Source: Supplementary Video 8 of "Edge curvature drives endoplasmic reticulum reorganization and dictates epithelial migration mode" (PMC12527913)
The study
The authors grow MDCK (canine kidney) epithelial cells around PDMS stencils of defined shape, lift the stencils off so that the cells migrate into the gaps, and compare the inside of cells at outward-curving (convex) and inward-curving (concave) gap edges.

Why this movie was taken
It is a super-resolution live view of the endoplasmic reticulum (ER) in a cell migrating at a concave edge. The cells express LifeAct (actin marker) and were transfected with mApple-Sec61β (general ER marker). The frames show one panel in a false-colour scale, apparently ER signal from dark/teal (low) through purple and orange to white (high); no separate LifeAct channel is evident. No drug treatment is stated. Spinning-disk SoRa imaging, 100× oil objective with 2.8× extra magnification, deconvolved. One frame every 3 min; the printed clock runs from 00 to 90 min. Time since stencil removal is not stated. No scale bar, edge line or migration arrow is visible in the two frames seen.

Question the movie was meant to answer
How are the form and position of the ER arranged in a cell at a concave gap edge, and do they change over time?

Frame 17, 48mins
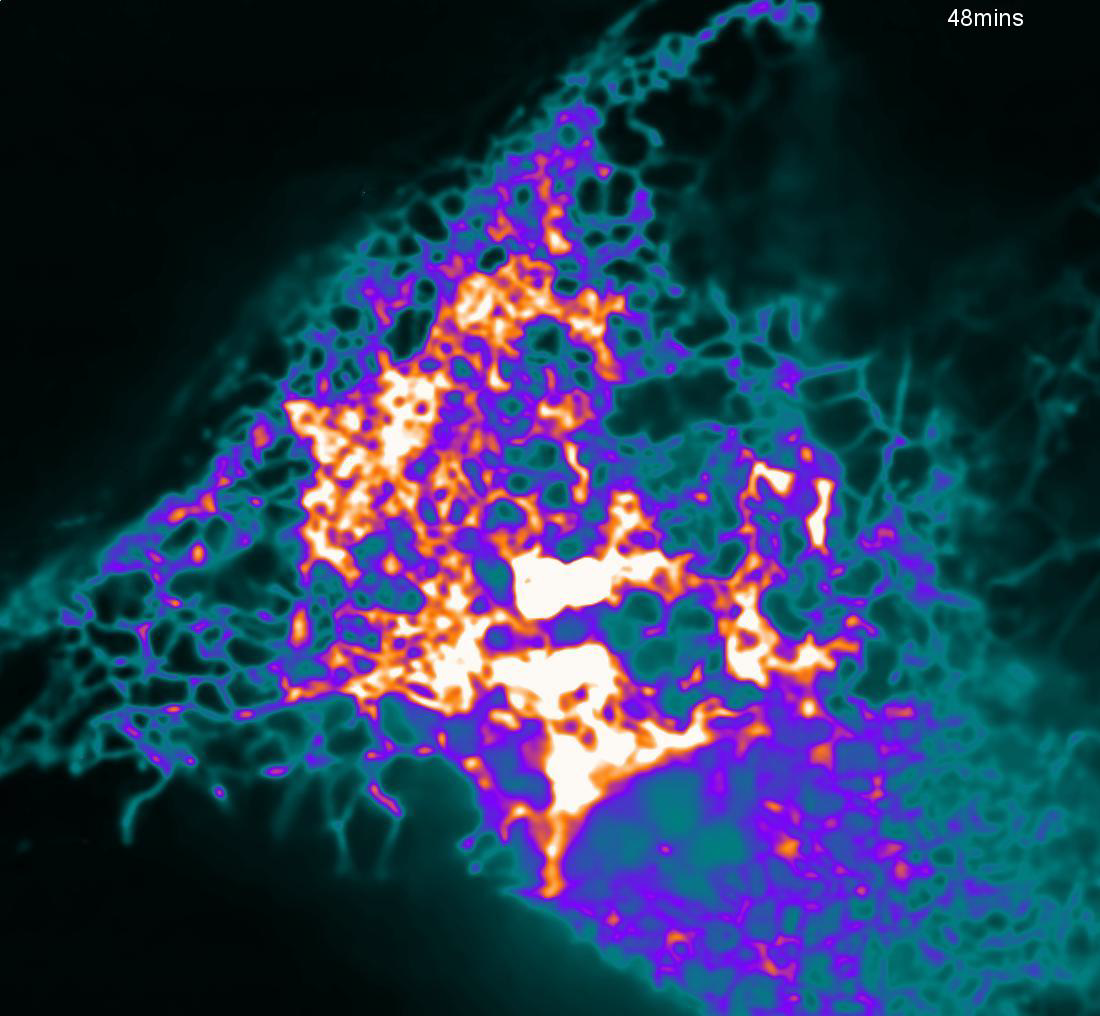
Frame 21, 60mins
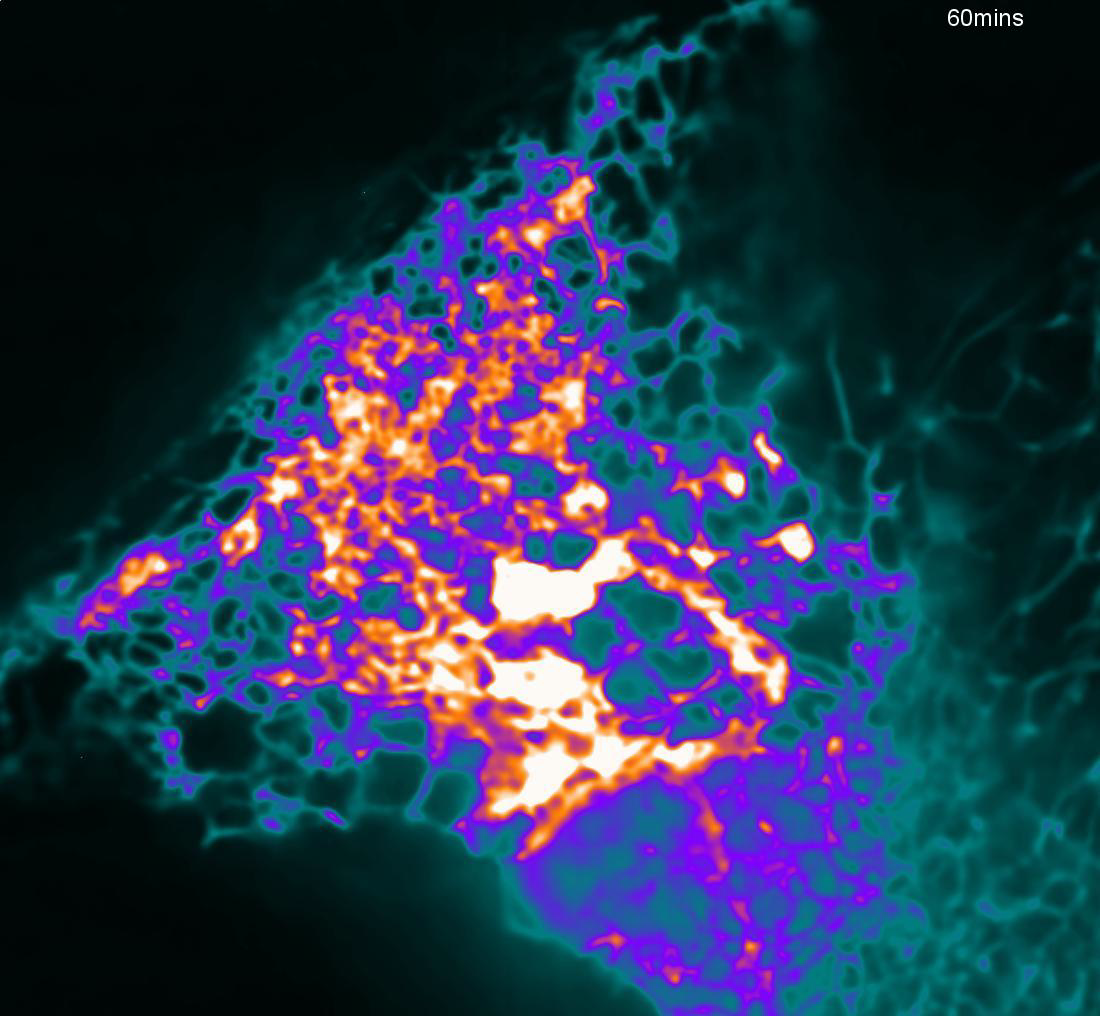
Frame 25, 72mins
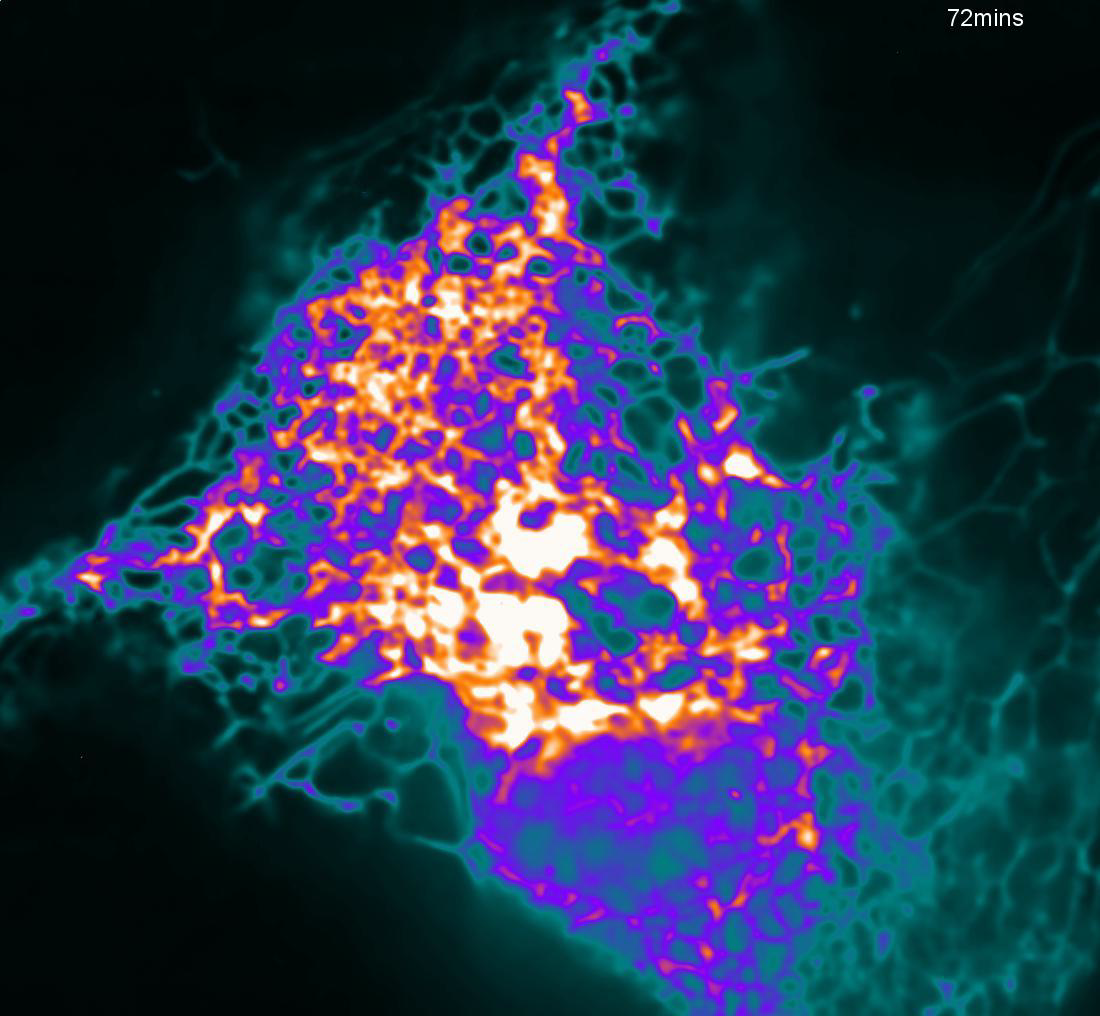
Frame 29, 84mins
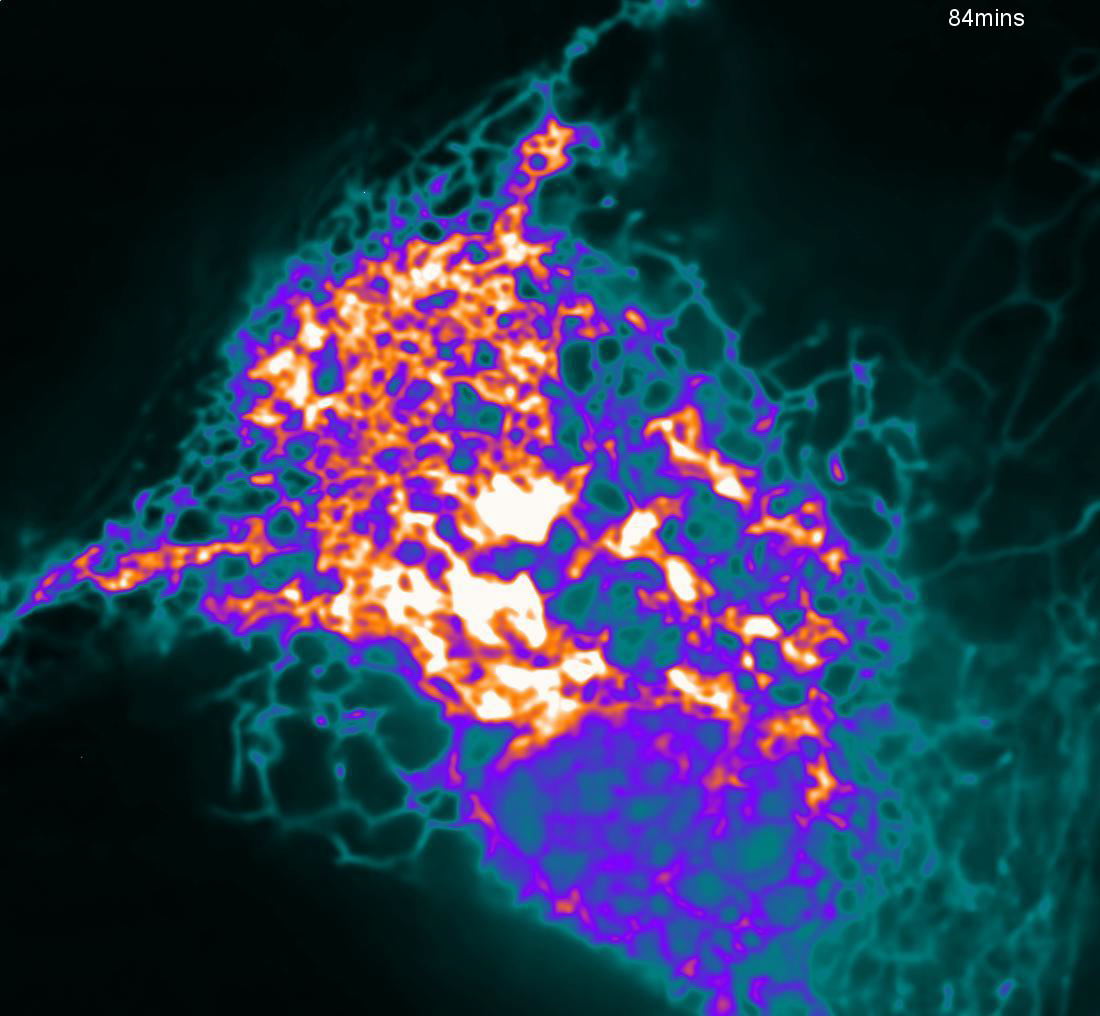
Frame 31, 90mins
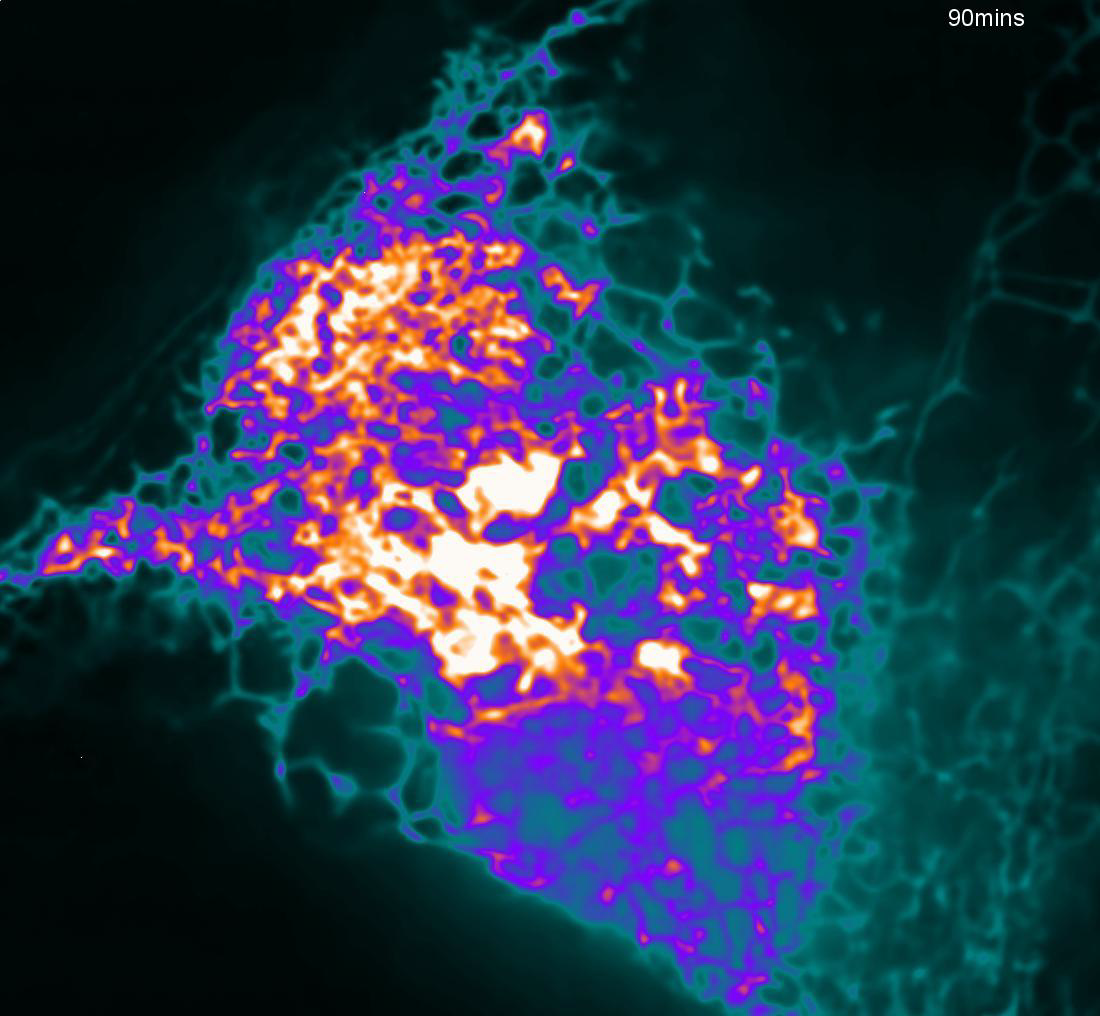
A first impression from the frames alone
Dense ER separates into two textures: a finely perforated edge zone and solid perinuclear bodies. Frames: from about 54-57 min the edge patches become one zone filled with many small, closely spaced holes, with a rounded front by 78-84 min. The body ahead of the nucleus stays solid at this display range. Both move gapward, yet they do not converge on one texture. Established: in other cells, dense peripheral ER that looked sheet-like has been resolved as tightly packed tubule matrix. Inference: concave-edge 'sheet-like' ER may be two structures, a dynamic tubule matrix or fenestrated sheet near the edge and true sheet or stacked membrane near the nucleus. Counting both as sheets would mislead. Display saturation may hide holes in the solid body.

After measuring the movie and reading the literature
Holed edge ER real; "solid" bodies overexposed
In this one cell the dense ER near the gap edge really is full of small holes that become more crowded over 90 minutes, but the "solid" bodies near the nucleus are shown overexposed, so the movie cannot tell whether they are a different kind of ER.

What could not be tested comes first: unclipped images, two-marker imaging, volume EM and hole lifetime. Without them the claim that concave-edge ER is two structures cannot be settled from this one cell.

The first reader saw an edge zone full of small holes and solid bodies nearer the nucleus. The edge half is real. With colour converted back to intensity, dense edge ER holds 4.2 clear minima per 10,000 px in frames 1-18 and 5.8 in frames 19-31, with hole diameter near 11 px throughout, brightness 0.64-0.70 and only 1-7 % clipping. It is not a new state: holes are there from the first frame. Some focus or height drift is present, and local contrast falls slightly.

The solid half cannot be judged. A compact white body is present in 31 of 31 frames, but it sits at the display cap. Brightened twofold, the holed edge zone itself turns 82-85 % white, with solid areas larger than the bodies (3 of 3 frames). Body borders are 1.4-2.2 times as steep as edge borders (6 of 6 frames), as expected if they exceed the cap. One result goes the other way: many edge holes survive twofold gain (4.5-6.7 per 10,000 px), so clipping alone hides them only if the bodies are much brighter still. The body's clipped area shrinks unevenly, with its sharpest drop in the last frame.

The two measurable comparison movies weaken the reading. Dense ER is holed in 2 of 2: a convex cell, and Climp63-labelled ER at a concave edge. Holes thus do not by themselves separate tubule matrix from sheet. The late edge density here is higher than in all seven sampled convex frames, so the mesh is not proved identical. No little-clipped movie shows the split.

The idea is in the paper. The authors write that dense concave ER consists of flat sheets as well as dense clusters of tubules, test this with markers, and conclude that sheets predominate. A reviewer raised the tubular-matrix alternative. The nearest outside paper I opened, PMC6314542, shows holed sheet, uniform sheet and clustered tubules as a continuum. What remains new is a rise in hole density in one cell.

I favour one continuous holed ER, brighter and clipped near the nucleus (about 55 %), over two separate structures (about 35 %). The mechanism is untested. The practical point is narrow: this movie, and Extended Data Fig. 5e of the same cell, should not be used to call its perinuclear ER solid.

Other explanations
1) First reader's two structures (holed edge matrix or fenestrated sheet; true sheet or stacked membrane near the nucleus). About 35 %. For: compact body in 31 of 31 frames, steep borders, holes that survive twofold gain. Against: no readable signal inside the body; perinuclear mass becomes holed; single general marker; split not seen in the one little-clipped comparison, Video 9.
2) Edge zone purely a dense tubular matrix rather than fenestrated sheet: not decidable here. Against a pure version: Climp63, p180 and Rtn4b-rim data in the paper. But Climp63-labelled ER is itself holed, and reviewer 2 notes that Climp63 also sits on tubules.
3) Edge holes are deconvolution texture: about 10 % as whole cause. For: Richardson-Lucy deconvolution. Against: holes about 10 px wide, some deeper than 0.2, resembling the peripheral mesh. Untested without raw data.
4) Rise in hole density partly from focus or height drift: about 30 % as contributor. For: sharpness falls, and correlates with hole density (-0.60). Against: most of the sharpness loss comes before the rise.
5) Overexpression-related stacked ER or aggregate: possible, untestable here.

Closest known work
PMC12527913 (source; opened): same cell and same sheet-versus-tubule-cluster question; no hole count or two-zone map in the parts read.
PMC6314542 (Schroeder 2019; opened) is the nearest outside paper: live STED shows holed sheet, uniform sheet and clustered tubules as a continuum, including holes in sheet next to the nuclear envelope. Same: holed and uniform dense ER coexist. Differs: COS-7/U2OS, holes below the diffraction limit (ours larger), no gap-edge geometry.
PMC6528812 (Nixon-Abell 2016; could not be opened): dense tubular matrices, known here only through citations.
PMC7708840 and PMC10373298 (abstracts only): tubular matrices versus sheets; Rtn4 density and ER curvature.
Left as new: only a rise of about 40 % in hole density in one cell.

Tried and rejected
Texture inside white bodies from the inverted scale: nothing readable, and the selection above 0.985 makes the flatness partly circular. Tubule width as a scale ruler: best width ran to the largest filter, unusable. Bleaching as cause of shrinking white area: displayed mean barely changes overall (0.223 to 0.225, peak 0.25), not clearly bleaching. Holes appearing only after 54 min: rejected. 'Clipping alone explains the solid bodies': weakened, since holes survive gain 2.0. Video 10 hole numbers are not compared directly because pixel size and clipping differ.

